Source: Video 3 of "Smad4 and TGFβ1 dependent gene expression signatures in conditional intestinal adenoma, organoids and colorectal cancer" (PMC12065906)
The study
The authors delete Apc, with or without Smad4, in the mouse intestine, grow organoids in Matrigel from the caecal adenomas that form, and compare how the two genotypes behave with and without added TGF-β1.

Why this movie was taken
It is one of four live-imaging movies (wild-type or null for Smad4, each untreated or given TGF-β1). By its number it is the Smad4-null (Apc and Smad4 both deleted), untreated movie; "wild-type" in this set means Smad4 intact, Apc deleted. The frames carry no label, so genotype and treatment rest on file order and the supplement's list and are not certain. One greyscale transmitted-light panel, no fluorescent marker, 10x 0.3 NA lens. The methods give one image every 15 min over 6 to 18 h at 37.5 °C and 5% CO2; the exact length of this movie is not stated. About 73 of the 145 frames are distinct. No clock or scale bar.

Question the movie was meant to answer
What happens to the shape, size and integrity of the organoids over the recording in this condition?

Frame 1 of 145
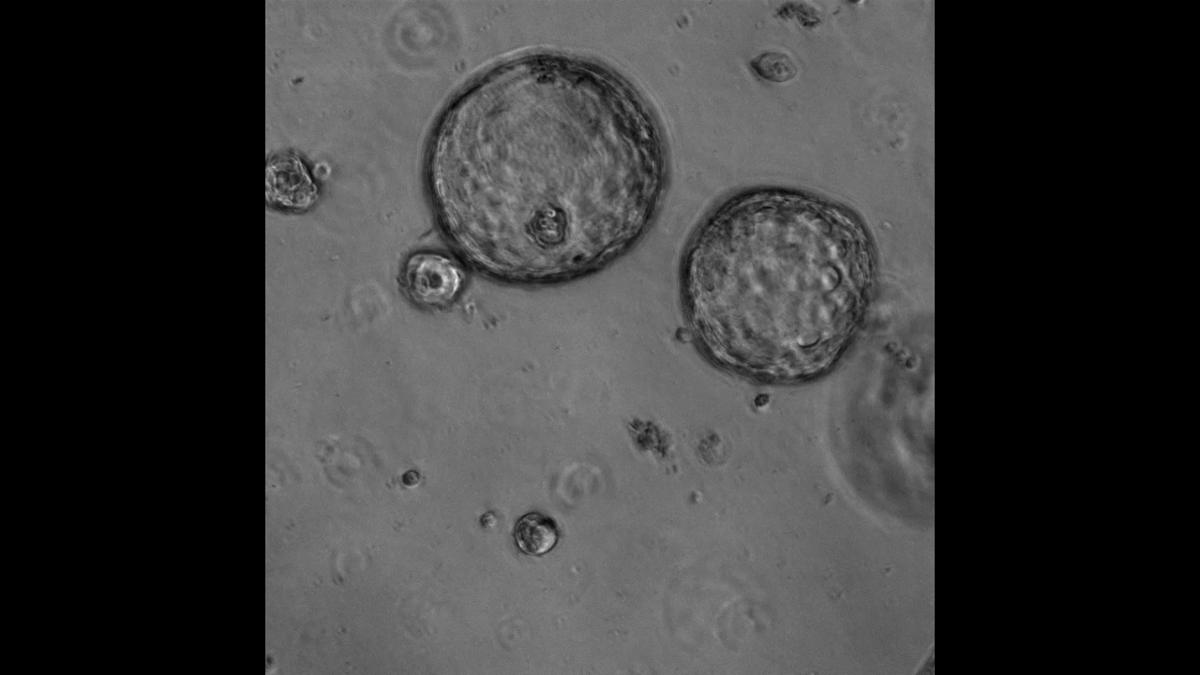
The adenoma cells have built closed epithelial cysts in Matrigel, each probably a single polarised layer with its base on the matrix and its apex facing a fluid-filled lumen. In Apc-deficient intestinal organoids generally, stabilised β-catenin keeps Wnt targets on, so cells stay progenitor-like and form spheres rather than budding crypts. Such cysts inflate as ion transport draws water inward and division adds wall cells, while tight junctions hold the pressure. TGF-β normally restrains this epithelium through Smad4, promoting arrest or death; if this is the Smad4-null, untreated culture, as file order suggests, that brake is missing and no ligand has been added, so the movie tests how the cysts behave without it.

At the start the epithelium is intact. The two large cysts have smooth, rounded outlines and thin continuous rims, as expected of a sealed, pressurised wall. The larger looks more distended, with a clearer interior; the mottled face of its neighbour suggests a thicker or less stretched wall, or shed material inside. A compact clump within the larger cyst's outline could be extruded cells in the lumen or cells on its wall; one focal plane cannot tell. Small cysts, one beside the larger cyst, and scattered single cells or fragments show that growth is uneven.

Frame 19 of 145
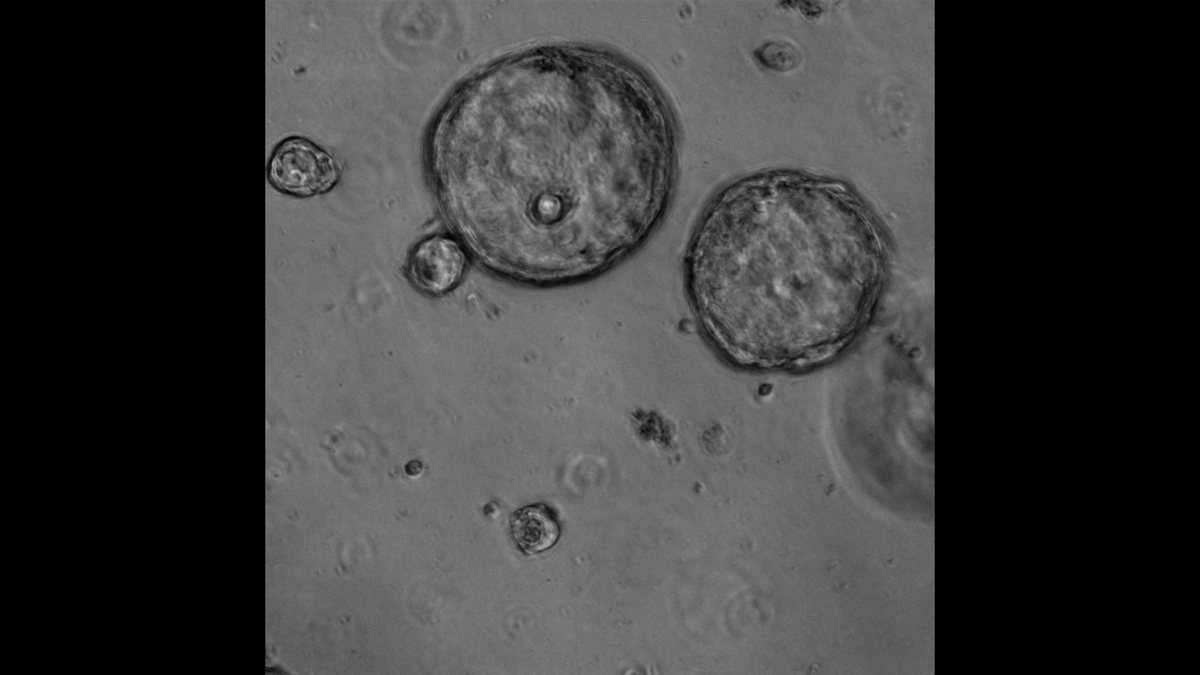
Both large cysts are still inflating slowly behind a sealed epithelium. The larger widens by roughly 5% and the second by about 3%, over about two hours if every distinct frame is 15 min. For spheres this means roughly a sixth and a tenth more volume, with wall area up by about a tenth in the larger and less in the second. Fluid secretion probably drives this, while the wall stretches, adds cells, or both; no division is resolvable here. Neither cyst shows a sudden drop in size, so the junctions appear to be holding.

The second cyst's wall is less even, with shallow undulations and a fold-like line along its lower inner margin. Its crescent-shaped features fade, suggesting cells rearranging or the cyst turning, though a focus shift could contribute. The clump within the larger cyst condenses into a compact, round body, compatible with dying extruded cells or a tightening cluster. The lowest small cyst enlarges slightly and becomes angular, whereas the one beside the larger cyst does not grow, so behaviour remains uneven.

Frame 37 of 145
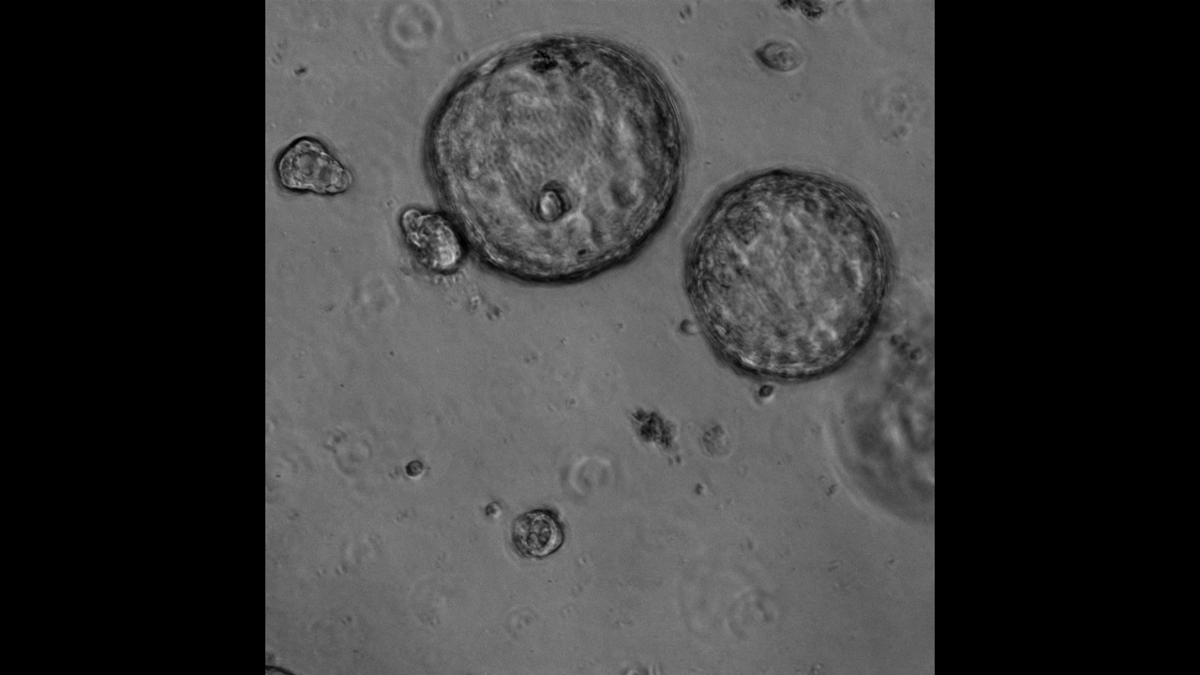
The small organoids are remodelling while the two large cysts stay sealed. Cells of the small cyst beside the larger one first draw in, and its outline becomes lumpy. They then push out a blunt lobe along their neighbour's flank, and the body follows over roughly an hour and a half at the nominal interval. Short streaks at its trailing edge could be retraction fibres or pulled matrix. This looks like lumen loss followed by actomyosin-driven collective movement, though a lumpy surface could also mean cell death. The small cyst farther along also pushes out a lobe, capped by a pale, thin-walled bulge on the side facing the larger cyst, which makes it pear-shaped; a large bleb or a locally yielding wall could each do this. The lowest one rounds up again, so its angular shape was temporary.

The larger cyst widens only another 2 to 3%. The second gains about as much, in every direction, and its undulating wall becomes smooth and round, as expected if fluid pressure is tensing a slack epithelium. The clump within the larger cyst persists without breaking up.

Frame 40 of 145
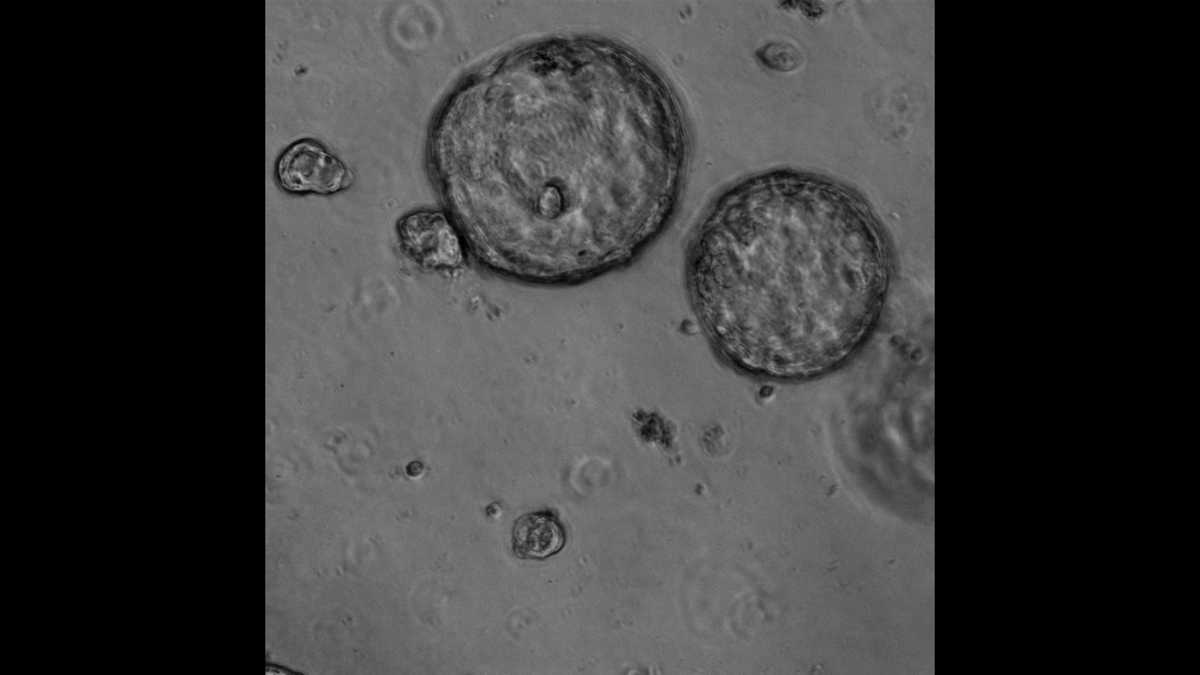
The larger cyst's wall is deforming locally while its lumen stays inflated. Over roughly half an hour at the nominal interval, a small knob rises from its outer margin on the side facing the second cyst, then subsides to a low shoulder. By the end, the opposite upper margin has also flattened and become slightly kinked. The diameter barely changes, so any fluid loss must be small. Local contraction of the wall, cells rounding to divide or being squeezed out, or a brief weak spot could each explain this; the images cannot separate them. The second cyst stays round and its wall even.

Beside the larger cyst, the small organoid's narrow lobe broadens as the rest of the cluster fills in behind it, making a squatter mass still pressed against its neighbour. This continued reshaping favours living, contractile cells over simple disintegration, though some may be dying. The lowest small cyst develops a slight bulge, so its rounding was temporary too.

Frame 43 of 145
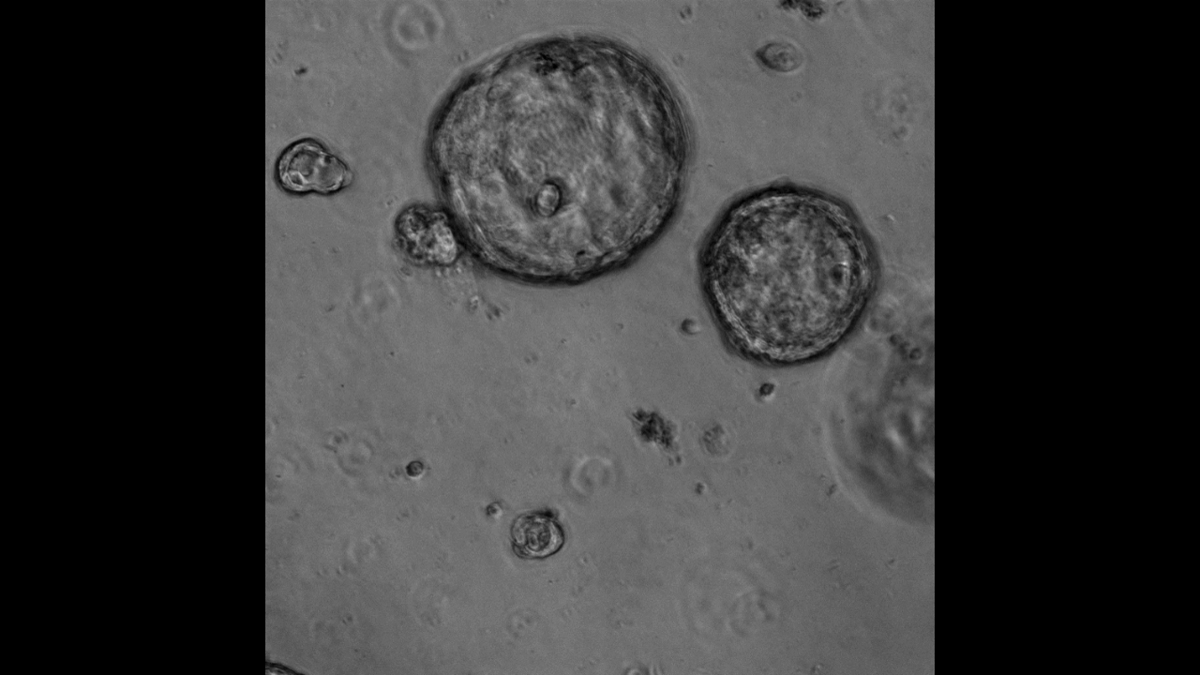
The second cyst has abruptly lost luminal fluid and partly collapsed. Between two distinct frames, nominally 15 min apart, its diameter falls by about 14%, equivalent to roughly a third of its volume if it stays near-spherical. Its larger neighbour hardly changes size, arguing against a medium-wide osmotic shock or a focus shift. Loss this fast fits a transient breach in the epithelium, with tension and lumen pressure driving fluid out. Neither a hole nor expelled material is visible, so the site of the leak is unknown.

As the wall recoils, its rim becomes thicker and darker and its outline slightly angular, as expected when stretched cells shorten and heighten. The remaining round, inflated shape suggests that the breach was small or resealed quickly. The earlier smoothing of this wall may therefore have marked rising tension before failure.

Beside the larger cyst, the small organoid's cells round into distinct lobes, again compatible with contraction or dying cells.

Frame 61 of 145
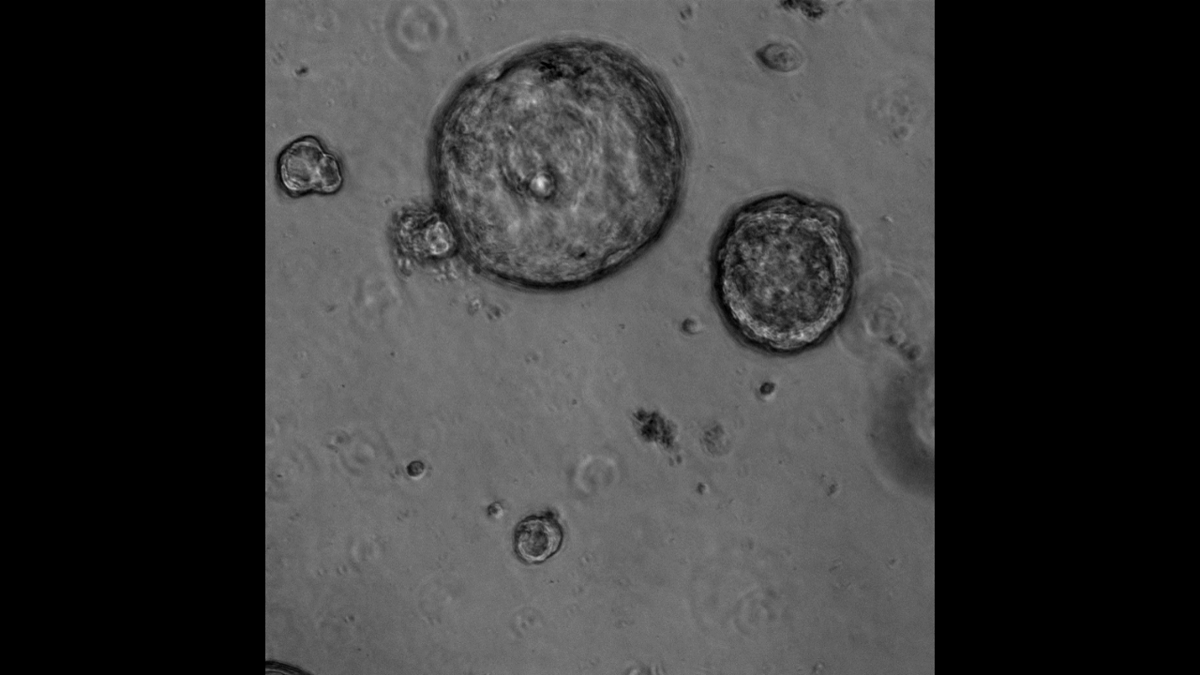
The second cyst keeps deflating, and part of the loss comes in a second jump, so the epithelium has not regained a lasting watertight seal; my earlier suggestion of quick resealing now looks unlikely. After the first collapse it shrinks only about 3% in diameter over half an hour. It then loses another 6% within one nominal 15 min step, roughly a sixth of its remaining volume, before slowing to a creep. A leak that partly closes and reopens, or a fresh break, would produce such a stepwise course. Over about two hours it narrows by nearly a fifth and shortens by about a tenth. Its wall becomes a thick, wrinkled band around a darker interior, consistent with cells shortening laterally and growing taller as tension falls.

The out-of-focus cyst beside it draws back in that same step, suggesting that it too lost fluid, although displacement is possible. The coincidence could mean the neighbours pull on shared matrix or met a brief local disturbance. The larger cyst does not drop with them; it stops expanding, narrows by a few percent and buckles slightly at its upper margin, but stays inflated.

The small organoid beside it frays into loose granules, now favouring cell death over the collective movement I proposed. The farther small cyst shortens, and a cleft divides it into two lobes.

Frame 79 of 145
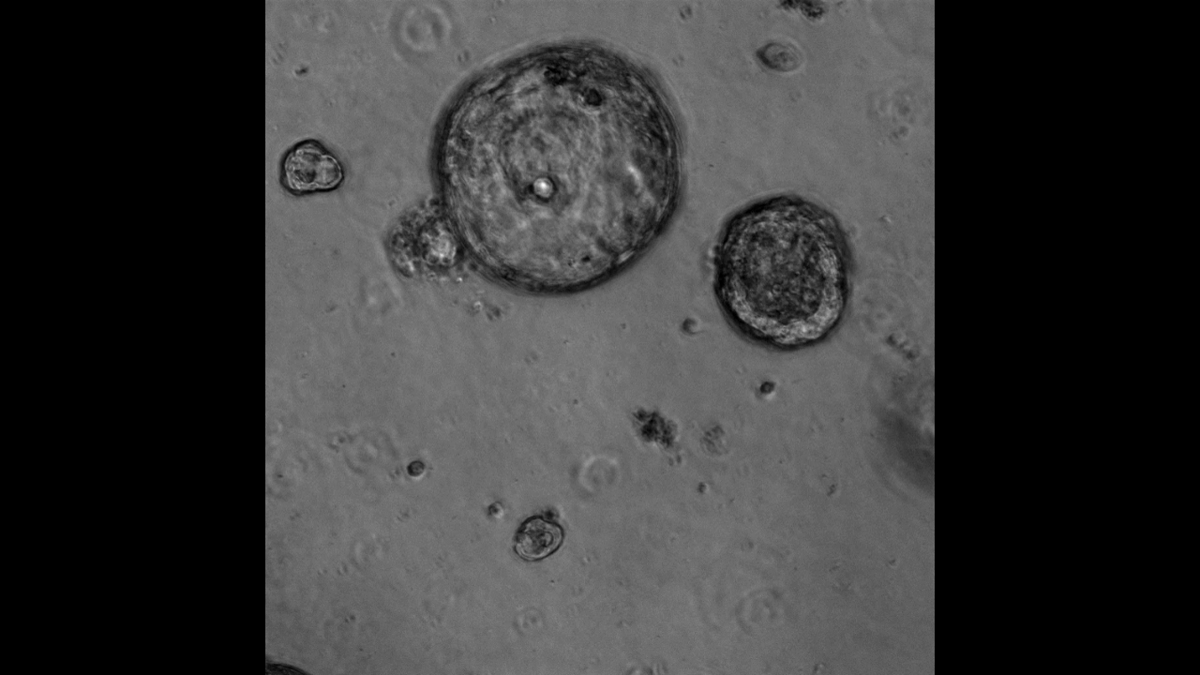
The second cyst's deflation is slowing, as expected when little pressure remains to drive fluid out. Over roughly two hours at the nominal interval it loses only about 5 to 6% of its diameter, with no further sudden step. Its folded upper wall and blister-like flap smooth out while the lower wall stays thick, suggesting that the slack epithelium is rearranging into a smaller, taller-celled shell. Tiny protrusions on the flank facing the larger cyst could be blebs or shed cells. It does not reinflate, so there is no sign of recovered net secretion or sealing.

The farther small cyst briefly balloons. Midway through, its lobe facing the larger cyst swells within one step into a pale, thin-walled dome, persists for one more distinct frame and then withdraws over about half an hour. The organoid ends smaller and more compact, with its cleft much shallower. A very large bleb, or a weak patch of wall bulging under luminal pressure and then draining, could each explain this; the recovery shows its cells can still pull the surface back in.

The larger cyst narrows by about 3% but lengthens slightly, a shape change with little net fluid loss. Late on, a dark, round body appears near its upper wall, possibly an extruded or dying cell. The granular organoid beside it swells into a loose mound, further favouring death. The lowest small cyst turns oval.

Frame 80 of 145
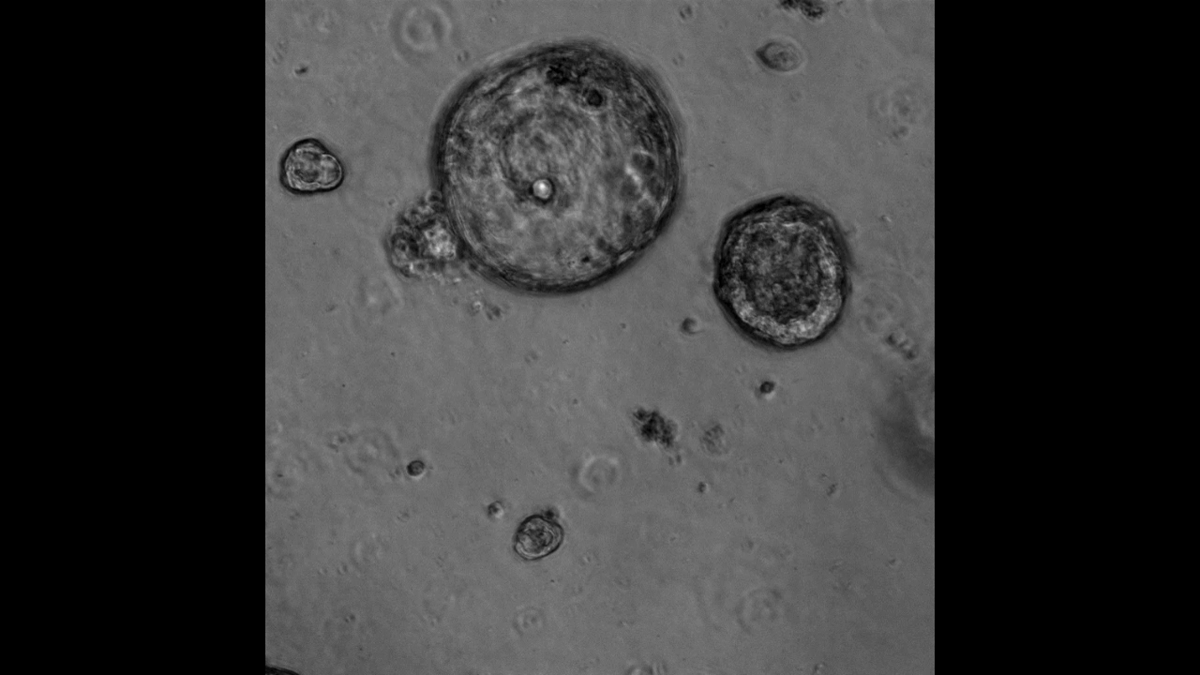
Part of the larger cyst's wall is changing while its lumen stays inflated. Within one step, nominally 15 min, several rounded, blister-like bodies become distinct just inside the flank facing the second cyst, where only a bright streak and mottling were visible before. They could be cells rounding up or being extruded, large blebs, or small folds in the wall; a slight focus change could sharpen them, and one plane cannot show whether they lie in the epithelium or the lumen. The cyst's diameter hardly changes, so there is no sign of a breach there yet. The dark body near its upper wall persists, so it is a real structure, still compatible with an extruded or dying cell.

The second cyst neither shrinks measurably nor reinflates, but the tiny protrusions on its flank become much less distinct, more like transient blebs or loosely attached debris. The granular organoid rearranges slightly without regaining a continuous wall.

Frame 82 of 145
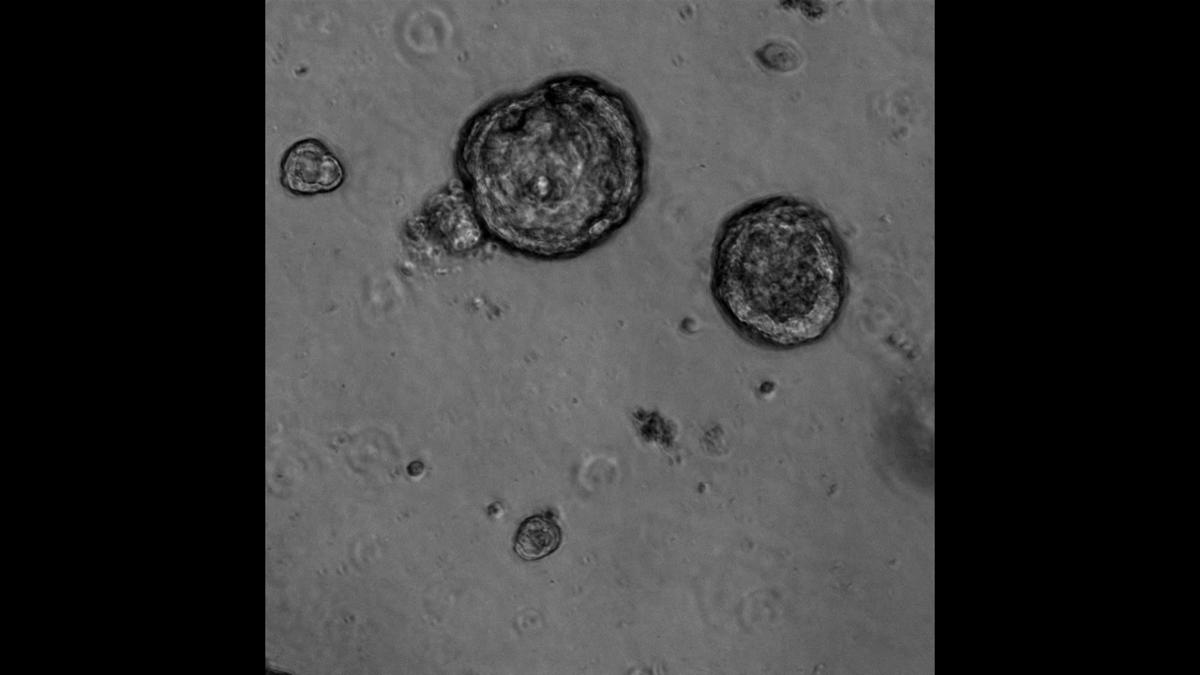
The larger cyst has now abruptly lost its luminal fluid, repeating its neighbour's failure on a larger scale. In one step, nominally 15 min, its diameter falls by about a quarter, equivalent to more than half its volume if it stays near-spherical. Such speed favours a rupture of the epithelium, with wall tension driving fluid out, over gradual reabsorption. The second cyst barely changes, again arguing against a shared osmotic shock.

The recoiling wall becomes thick and dark, as expected when stretched cells shorten laterally and grow taller, and a notch with an inward fold forms at its upper margin. This could be the breach or simply buckling of excess wall. The blister-like bodies are no longer distinct; they may have marked a weakening wall, but no hole is visible there.

The granular organoid is dragged inward with the retreating wall, trailing loose material, so it is probably attached to the cyst or to shared matrix. The central clump survives largely in place.

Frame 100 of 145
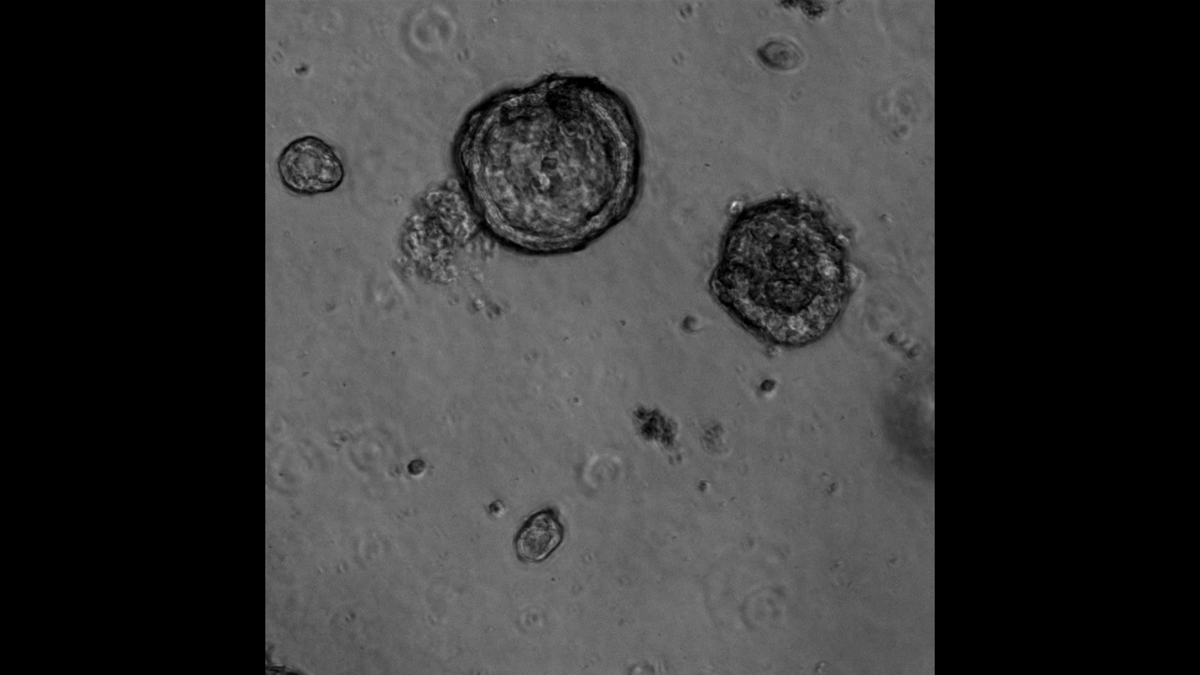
The second cyst's epithelium is now breaking down rather than only going slack. Over roughly two hours at the nominal interval its overall size hardly changes, but rounded, cell-sized bodies become distinct within its outline, and small blebs or shed cells appear on its upper margin and then spread around its outer surface. Cells may therefore be rounding up or leaving the wall on both sides, though one plane cannot show whether the inner bodies lie in the lumen. Its outline turns angular and ragged, and the thick lower band loses its clean inner edge. This fits cells dying or losing adhesion after collapse, though living cells can also bleb as they contract. My idea that it was settling into a smaller, taller-celled shell now looks too optimistic.

The larger cyst behaves differently. After its sudden collapse it shrinks only 1 to 3%, and its upper notch becomes shallower as the wall forms a more even, thick band. It may have resealed, or simply relaxed until little pressure remained; it does not reinflate. Dark, crumpled tissue near the former notch becomes more compact; a dark patch marked this margin before collapse, so it need not mark the breach.

The granular organoid's last compact lobes disperse, strengthening the case for death, while the farther small cyst rounds up around a single clear lumen and stays intact.

